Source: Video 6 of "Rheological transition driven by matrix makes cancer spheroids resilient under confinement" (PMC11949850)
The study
Ovarian cancer cells spread through the peritoneal fluid as floating clusters (spheroids). The authors compare two forms, "moruloids" (mulberry-like, no lumen) and "blastuloids" (smooth, compacted surface, internal lumen, outer matrix coat), by atomic force microscopy, flow through a narrow channel and computer simulation.

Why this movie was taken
Most experiments use the OVCAR-3 cell line; this one uses a blastuloid from freshly harvested spheroids of a patient with high-grade serous ovarian cancer with ascites. A companion movie shows a patient moruloid. The sample is drawn by a withdrawing syringe pump (1,000 µl/h) through a PDMS channel with a constriction, made to mimic confined peritoneal spaces. Single panel, transmitted light, no fluorescent marker or drug treatment described. The methods state high-speed recording at 1,000 frames per second and 1 pixel = 1 µm; whether both hold for this exported file is unsure. No clock or scale bar is printed, and flow direction is not stated.

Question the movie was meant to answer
How does a patient-derived blastuloid behave, in shape and integrity, as it passes through the constriction?

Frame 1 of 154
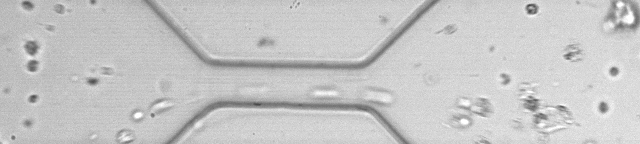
High-grade serous ovarian cancer cells shed into ascites survive and spread as clusters, and the form under test here is the blastuloid: adherent epithelial cells around a fluid-filled lumen, wrapped in a matrix coat. In other work, blastuloids, including patient-derived ones, carry a basement membrane-like coat of collagen IV and laminin (PMC8358442), and their volume changes with fluid entering the lumen and with the state of cell-cell junctions (PMC12590526). Junctions, cortical tension and coat should therefore resist separation. Suction through the constriction will squeeze and shear the cluster within moments, too fast for gene expression or growth to matter, so the test is of its existing mechanics: does it deform, lose its lumen, shed cells or tear, and does it recover its shape?

At this moment the neck holds no spheroid. It is roughly 40 µm wide if the stated scale holds, and only single cells or small fragments are passing; their drawn-out outlines probably reflect motion blur in the fastest flow, so they are not evidence of cell stretching. The wide chambers carry scattered cells and loose small clumps, as expected of a heterogeneous patient sample. The close-up object is a small, ragged body with no resolvable lumen. A larger, refractile mass cut off at the chamber's edge could be an arriving spheroid, but its identity and direction of travel are still unknown.

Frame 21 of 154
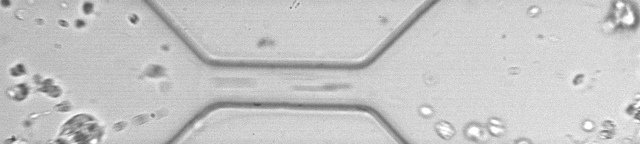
Suction is now delivering a compact spheroid toward the neck, and it is probably the blastuloid to be tested. Single cells crossing the constriction and moving away beyond it set the flow direction, placing the spheroid upstream. Its visible part is about 45 µm across at the stated scale, similar to or slightly wider than the 40 µm neck, so it will probably have to deform a little. Its rounded, continuous margin fits a cohesive, junction-linked surface, but its mottled interior shows no clear lumen. It keeps this shape as it drifts in the slow, wide chamber. A file of small cells runs ahead of it, either a loose strand or separate cells in the same stream.

Single cells streak in the neck but look compact again after leaving it, which supports the blur reading, though brief elastic stretching remains possible. The refractile mass suggested earlier as an arriving spheroid has stayed put downstream, so it is probably adherent material. The loose cluster seen downstream simply drifts away.

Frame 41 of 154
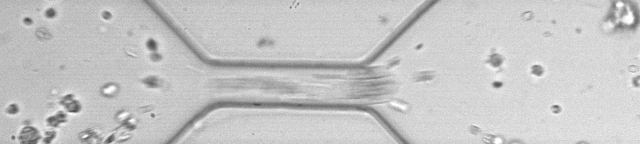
The flow pulls the presumed blastuloid through the constriction, and it reaches the far mouth as one body. It accelerates as the chamber narrows, tilts into the entrance near one corner, then crosses the neck in about eight frames at 22–25 µm per frame, milliseconds if the stated rate holds. Inside, it spans nearly the full 40 µm width, so it is probably squeezed only modestly, with cell-cell adhesion and cortical tension (perhaps also the coat) resisting separation. Motion blur along the flow hides its true length, internal structure and any lumen, so elongation cannot be measured here.

It does not clog, slow down or visibly break in two. The small dark cell that exits ahead of it was already ahead at the entrance, so it was not shed. A refractile cell emerges from under its lower flank in the neck and draws ahead; it could be a shed cell or one that passed at another depth. Cells trailing the spheroid at the entrance lag in slower flow, and the longer smear now behind it is the loose clump that followed it in. The file of cells noted earlier drew apart and went ahead, favouring separate cells over a strand.

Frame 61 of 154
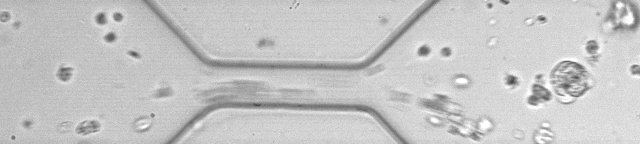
The blastuloid leaves the neck intact and is nearly round within about three frames, then slows as the widening chamber spreads the flow. Now in sharper view, it measures about 39 µm in both directions, with a smooth, continuous rim, so its junction-linked surface layer has held. This is a little less than the 45 µm I judged from its partly hidden outline: the spheroid about matches the neck's width, so its roundness may reflect weak side-to-side squeezing as much as fast elastic recovery. The mottled cells still hide any lumen.

A clear, thin-walled bulge stands out from one side and persists through the slowdown. It could be a bleb, lifted coat or a transparent attached cell, and may predate the transit.

The three-cell clump behind is probably the loose one that followed it in, not shed tissue. A small dark cell already downstream drifts at a steady 4 µm per frame until the faster spheroid reaches it; its outline then overlaps the spheroid's, so it may be touching it or passing at another depth. Looser aggregates continue through, some emerging as a strung-out group.

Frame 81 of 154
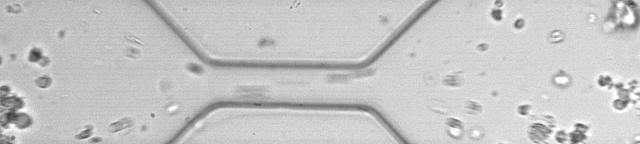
The blastuloid holds its shape after the squeeze and drifts out of view still nearly round, with a continuous rim and no cells seen leaving it. I see no further slow relaxation, so any deformation had probably recovered almost at once, as expected of an elastic, junction-linked shell, or was small to begin with. The clear bulge keeps its size and stays on the same flank, so the spheroid is not tumbling. A second, fainter cap lines the leading margin, which slightly favours blebs or lifted coat over one attached cell. A lumen remains unproven.

The small dark cell it had caught up with shows through its outline, then reappears behind its trailing margin, so it passed at another depth and was neither attached nor shed. Another cell beside its leading side is nearly overtaken across a clear gap, so that one is also separate. The clump behind opens into several cells that shift around one another while keeping contact, suggesting weaker, fewer adhesions than in the blastuloid.

Upstream, a larger, grape-like aggregate enters with cells bulging individually from its surface, unlike the smooth blastuloid.

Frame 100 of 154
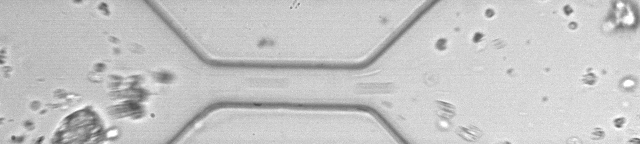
Suction now brings in a second cohesive spheroid, large enough to test confinement properly. Behind the grape-like aggregate, a dome with a continuous, dark rim enters at the chamber's side, its visible part already about 55 µm across at the stated scale and still cut off, against a neck of about 40 µm. Its smooth margin suggests a compacted, junction-linked surface layer, perhaps coated, though a small bright knob projects and its mottled interior shows no clear lumen. It may be the blastuloid the movie was meant to show; my earlier identification of the smaller spheroid is therefore less certain.

The aggregate, nearer the midstream, draws ahead of the dome, so the two are not firmly joined. Its cells, including a paler group along its midstream flank, travel together as it reaches the chamber's narrowing, still bulging separately, which implies less compaction. A dark cell and its paler neighbour, touching or overlapping at first, separate along the accelerating stream, showing that its stretching flow parts weakly bound or merely neighbouring cells before the neck.

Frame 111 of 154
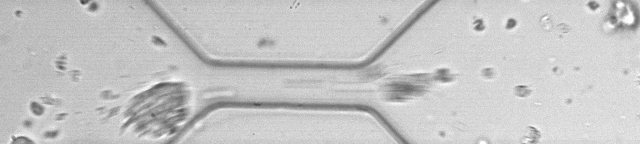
The flow carries the large spheroid to the mouth of the constriction as one cohesive body, and real confinement is about to begin. Nearly its whole outline is now in view, roughly 55–60 µm across and 70 µm long including some blur, so it must narrow by nearly a third to fit the 40 µm neck. Its margin stays continuous, as expected if junctions, cortical tension and perhaps a coat share the load. Its leading face looks blunt beside the converging wall, possibly early deformation, but the streaks along the flow are probably motion blur, not stretched cells. A lumen is still not visible.

The bright knob I described as projecting from it pulls away and enters the neck first, so it was a separate or weakly attached cell or particle.

The grape-like aggregate crosses within several frames, and most of it emerges together. Part of the paler group on its flank, which travelled with it up to the entrance, lags near the wall and falls behind by the exit. Slower near-wall flow probably sheared these cells off, unless they lay beside the main mass without firm contact. The dark cell ahead slows after the exit, and the aggregate catches up with it.

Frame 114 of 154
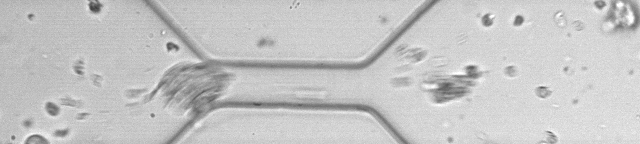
The large spheroid starts squeezing into the constriction, and it is being reshaped rather than split. Its front now fills the mouth, with both flanks at or very near the opposing corners, while its wider rear is still in the chamber. The front advances about 11–19 µm per frame and the rear only 8–10, so the body lengthens from roughly 70 to 84 µm; growing blur explains part of this, but the unequal speeds suggest real stretching. Cell-cell adhesion probably transmits the pull through the body while its cells, and any lumen, shift or deform.

The flank beside the nearer wall lags, and the streaks curve around that corner, so the spheroid is probably also pivoting there; wall contact or slower near-wall flow could cause this. A tapered tail could be a weakly held cell, stretched coat or blur. The dark dot left behind never moves, so it is not a shed cell.

Downstream, the aggregate's lagging part resolves into a separate group of a few cells, so the aggregate has probably lost a piece in transit.

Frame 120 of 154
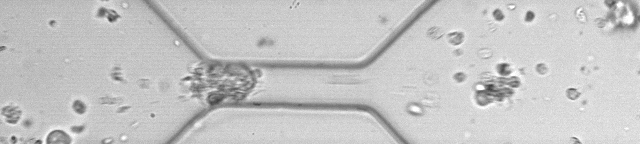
The large spheroid wedges in the mouth and almost stops, then begins to creep in. Its front slows from nearly 20 to about 3 µm per frame by frames 116–118, then picks up to 4–5, while small cells ahead of it in the neck still move at 25–30. Wall contact and resistance to deformation are therefore probably braking it, with fluid still leaking around it.

Over these frames its wider rear, about 50 µm, is drawn in until its flanks lie nearly parallel to the walls, while its length stays near 75–80 µm. Cells probably rearrange and compress behind a rounded front, held by their junctions.

Nearly at rest and sharp, the spheroid shows a smooth dark rim on its front but a lobed rear with individual cells bulging. No lumen is visible, although the companion OVCAR-3 blastuloid movie shows one plainly, so its identity as a blastuloid is less secure. A small round cell stays attached at the leading tip, beside a faint clear cap that could be a bleb or lifted coat. The tapered tail resolves into ragged lobes, with no clear detachment. A separate dark cell creeps along the wall to the entrance corner and disappears against the spheroid's flank.

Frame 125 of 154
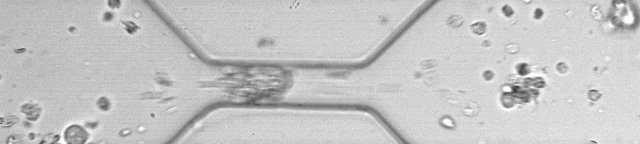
The large spheroid works free of its partial jam and slides fully into the neck as one body. Its front speeds up from about 5 to 8 µm per frame as the wide rear is drawn past the corners, and its length stays near 80 µm, blur included. Once the wide rear has been reshaped to fit, further entry needs less deformation. The remaining resistance is probably wall friction or thin-film drag, since the flanks still nearly fill the neck and a small cell ahead moves more than twice as fast.

That small dark cell appears beside the wall just ahead of the leading flank and draws away at about 17–20 µm per frame. The tip cell is still on the front when it appears, so it is not the tip cell. It most likely is the dark cell last seen at the entrance corner, having slipped past between body and wall, although shedding from the hidden flank is possible. The tip cell then blends into the blurred front. The streak now touching the rear is a small follower catching up, not a stretched tail.

Downstream, the aggregate keeps its cell arrangement while steadily overtaking the dark cell beside it, so the two are not joined.

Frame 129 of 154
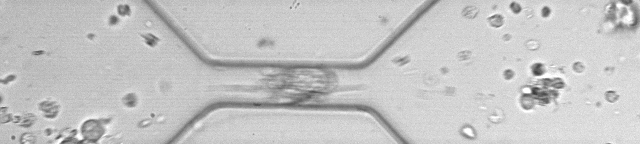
The large spheroid now travels as a plug, with most of its reshaping apparently finished, and it keeps gaining speed. It accelerates from about 8 to 11 µm per frame, and front and rear keep pace, so its length stays near 80 µm, blur included. The body neither stretches further nor breaks, so its junctions are holding under sustained squeeze; cells may still shift inside, but blur hides this and any lumen. An oblique dark crease on one flank travels with the body and could be a fold or a boundary between lobes.

A thin streak emerges ahead of the front near that flank. Fast followers reach the rear and merge with its outline, so this is probably one slipping past above or beside the body, though a shed cell is possible. The plug therefore does not seal the neck. The dark cell that preceded it leaves the neck, slows and looks compact again, so it was not lastingly stretched.

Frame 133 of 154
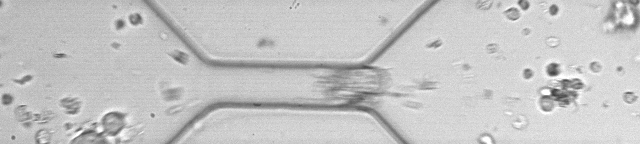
The large spheroid begins to leave the constriction as one body, its length still near 75–80 µm, blur included. It gains a little speed, to about 13–15 µm per frame, and its front has passed the exit corners while much of the body remains confined. The emerging part has hardly widened. Any elastic recovery is either not yet complete enough to see or held back by the part still squeezed in the neck.

Paler, blurred tissue lies ahead of the oblique dark crease, between it and the wall, so the crease is more likely a boundary between lobes than the body's own margin. Such a recessed flank would make the seal uneven and could let fluid through.

Several small cells or fragments emerge ahead along that flank, moving faster than the spheroid, and at least one slows and compacts in the chamber. A follower that reached the rear earlier would arrive at about this time, so bypass is plausible, but shedding from the leading flank cannot be excluded.

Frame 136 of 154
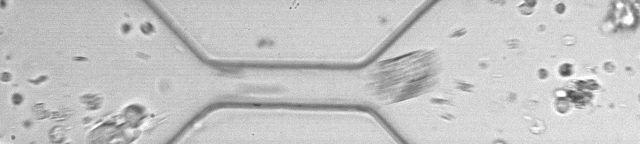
The large spheroid clears the constriction in one piece, and only part of its width returns at first. As its rear leaves the neck, it travels about 15–19 µm per frame and measures roughly 80 µm long, blur included. Its narrowest width is about 48 µm, against about 41 in the neck and 55–60 before entry. The released spheroid is therefore still narrowed. Its cells and junctions probably relax viscoelastically as cells slide back.

It veers toward one chamber wall, and its streaks follow that path, so they remain blur. Its flank and oblique crease both begin to tilt away from the channel axis, so the elongated body is starting to rotate, probably because the stream is faster on its midstream side. Tissue lies on both sides of the crease, which fits a boundary between lobes.

The small cells ahead veer toward the other wall and slow, clearly separate from the spheroid; their origin is unresolved. Behind it, a follower crosses the emptied neck at about 40 µm per frame, consistent with the obstruction having lifted.

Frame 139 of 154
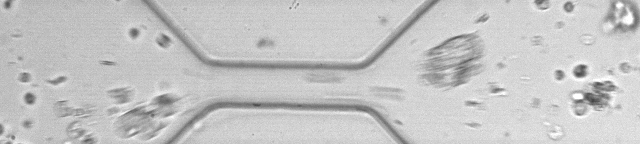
The large spheroid slows beyond the constriction and turns as it goes, while its true width recovers only a little further. Its speed falls from about 19 to 14 µm per frame. Across the line of travel it widens from about 48 to 52 µm and along it shortens from about 80 to 75, but its narrowest width stays near 49. Fading blur and rotation therefore explain most of this change: the flank and the oblique crease steepen together, as expected when the stream is faster on one side of an elongated body. Some stored tension in junctions and cortices may still be relaxing. It remains short of its 55–60 µm entry width.

The flank margin stays continuous, and I see no cells leaving. A pale patch persists between two darker lobes, perhaps a cleft; it is not clear evidence of a lumen.

Followers cross the open neck at about 30 µm per frame near one wall and 40–45 nearer midstream, as expected of unobstructed flow. Upstream, another large aggregate, with a rounded cell or lobe bulging from it, approaches the entrance. A small clump travels beside its trailing flank across a pale gap.

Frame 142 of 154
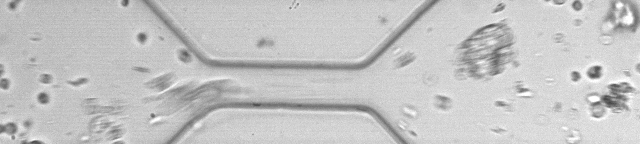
The large spheroid keeps slowing and turning, and its narrowest width creeps up to about 52 µm, close to its 55–60 µm on entry. Its speed falls to about 10 µm per frame. It now measures roughly 60 µm across its path and 70 along it, but its long axis and crease have swung by some 40° since leaving the neck, so much of the apparent widening is rotation and only a few micrometres are recovery. Elastic junctions and cortices probably drive that part, helped by the spreading flow. A pale lobe, probably a cell, becomes distinct at its trailing corner, still attached. Small bright patches travel with the tissue and could be gaps between cells or refractile cells; they do not show a lumen. The small cells ahead are slower and being caught up, so they were not just shed.

Upstream, the next aggregate enters the neck without pausing. Its dark leading lobe accelerates from about 13 to 27 µm per frame while its rear lags, lengthening it from about 70 to 90–100 µm. Blur contributes, but the unequal speeds suggest real stretching. The small clump beside its trailing flank still moves across a gap, then follows it into the mouth.

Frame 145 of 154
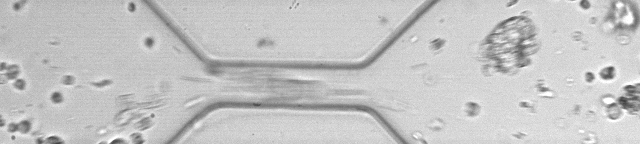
The large spheroid stops changing shape as it slows, so most of the visible recovery is probably complete. Its speed falls from about 9 to 7 µm per frame while it stays near 75 µm in its longest dimension and 52–53 in its narrowest. Its rotation has also nearly ceased. Junctions and cortices have probably returned close to mechanical balance. The pale trailing lobe stays attached and now looks like a ring-edged cell or bleb. A small cell off the leading flank is slower than the spheroid and is overtaken until their outlines touch, so it is not being shed here. A lumen is still not visible.

The next aggregate enters the neck fully without jamming. Its front moves at about 30–33 µm per frame and its rear nearly catches that speed, so its lengthening levels off near 110–130 µm, counting blur and the small clump now running close behind its flank: stretching is concentrated at entry. A thin streak ahead moves slightly faster, perhaps a lost cell or a separate one. Beside it, a dark cell rounds the entrance corner slowly, probably held back by near-wall drag.

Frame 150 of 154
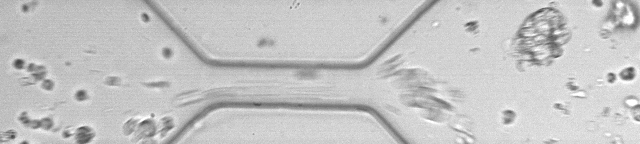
The next aggregate leaves the constriction by shortening along the flow and fanning out, whereas the large spheroid simply holds its form. As its front slows from about 33 to 15–20 µm per frame in the widening chamber, its faster rear catches up, so the main mass shortens from about 90 to 55–60 µm. It spreads obliquely to roughly 55–65 µm, well beyond the neck's width. A small group at its trailing flank shows again across a pale gap. It sits where the companion clump entered, so it is probably that clump and not torn tissue. Diverging flow, more than elastic recoil, probably drives the widening, and the loosely packed cells shift to allow it. The thin streak ahead slows and is caught by the front, so it did not pull clear.

The dark cell hugs the neck wall at about 17–21 µm per frame, well below the midstream speed, supporting near-wall drag.

The large spheroid, at about 6 µm per frame, keeps its shape and sheds no visible cells. A faint pale bulge on its trailing margin could be a bleb or lifted coat; no lumen is evident.

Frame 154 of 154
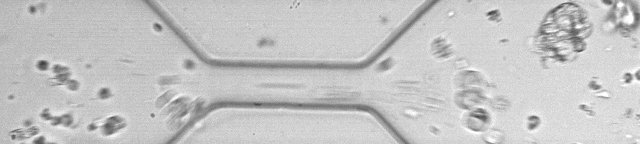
The looser aggregate spreads sideways in the widening chamber without clearly breaking, while the large spheroid ends the movie intact. The small cell group at the aggregate's trailing flank draws away across a widening gap, but it probably is the companion clump that already travelled separately before the neck, so this divergence is no evidence of failing junctions. The remaining cells line up across the flow, about 65 µm wide but only 35–40 µm long, and stay in contact as the mass slows to about 10 µm per frame. Diverging flow probably rearranges cells held by fewer or weaker junctions; one leading cell now looks round, so it shows no lasting stretch.

The large spheroid drifts at about 5 µm per frame with its cell pattern unchanged, about 70 by 54 µm, consistent with completed recovery. Its trailing bulge and hooked tag stay attached, favouring blebs, coat or held cells over shedding. Overall, it squeezed through, regained most of its entry width and did not break, but its lobed surface and undetected lumen leave its blastuloid identity unproven here.

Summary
In ovarian cancer spheroids, cell-cell junctions and cortical tension, sometimes helped by a matrix coat, resist the forces that deform or split a cluster. Here suction supplies the force, within about 0.15 s if 1,000 frames per second holds. The neck is about 40 µm wide at the stated scale. A compact spheroid about 39 µm across, matching the neck, crosses intact (frames 21–81). A larger one, 55–60 µm wide on entry, tests confinement properly. It enters at frames 111–114, nearly stops in the mouth at frames 116–118 while smaller cells still stream ahead, then slides through as a plug about 75–80 µm long, blur included (125–133). It leaves in one piece with a narrowest width of about 48 µm (136), which reaches 52–54 µm from frame 142 while the body also rotates by some 40°. Its shape then holds to the end, suggesting mostly elastic or fast viscoelastic recovery. A grape-like aggregate that crosses earlier probably loses a few flank cells (103–112). A later loose aggregate crosses without jamming (142–150) and spreads in the diverging exit flow; the group beside it had probably been separate before the neck.

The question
The movie answers partly. If the large spheroid is the intended blastuloid, it narrows by nearly a third, lengthens, passes without breaking and regains most of its entry width. Frames 111–122 show reshaping, 122–133 confinement, and 134–143 recovery; frame 154 shows it intact. Integrity of the main body is clear. Loss of one or a few cells is not excluded, because small cells emerge ahead of it while blur hides its flanks, but at least one probably slipped past along the wall: it appears at frame 122 while the tip cell is still attached. Blur and rotation limit the shape measurements. Blastuloid identity is not shown: even nearly at rest, the spheroid shows a lobed surface and no lumen or coat, whereas a companion OVCAR-3 blastuloid shows its lumen plainly. Lumen collapse or refilling therefore cannot be judged. The companion patient moruloid stays wedged for hundreds of frames, but it is larger, so the two are not a matched comparison.

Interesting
1. The large spheroid's narrowest width rises from about 41 to 48 µm as it leaves and to about 53 within some 10 frames, perhaps 10 ms. This suggests stored elastic tension rather than active cell movement. I am moderately sure, since rotation causes much of the apparent widening across its path and spreading flow also contributes. Test: shorter exposures, two viewing angles, and myosin inhibition or calcium chelation.

2. It brakes at entry, then speeds up once its wide rear fits, while fluid and small cells leak past. Entry deformation, more than the neck itself, may limit passage, and an uneven surface may prevent a full seal. I am fairly sure of the braking, less of its cause. Test: tracer beads, pressure recording, and wall coatings that change friction.

3. The grape-like aggregate travels as one unit to the entrance but emerges without part of its near-wall flank, whereas the compact spheroids keep their main bodies. Shear in constrictions might therefore disperse weakly joined clusters into smaller metastatic units. I have low to moderate confidence, from one aggregate whose flank cells may only have lain beside it. Test: track labelled clusters through necks of different widths, staining E-cadherin and checking viability afterwards.

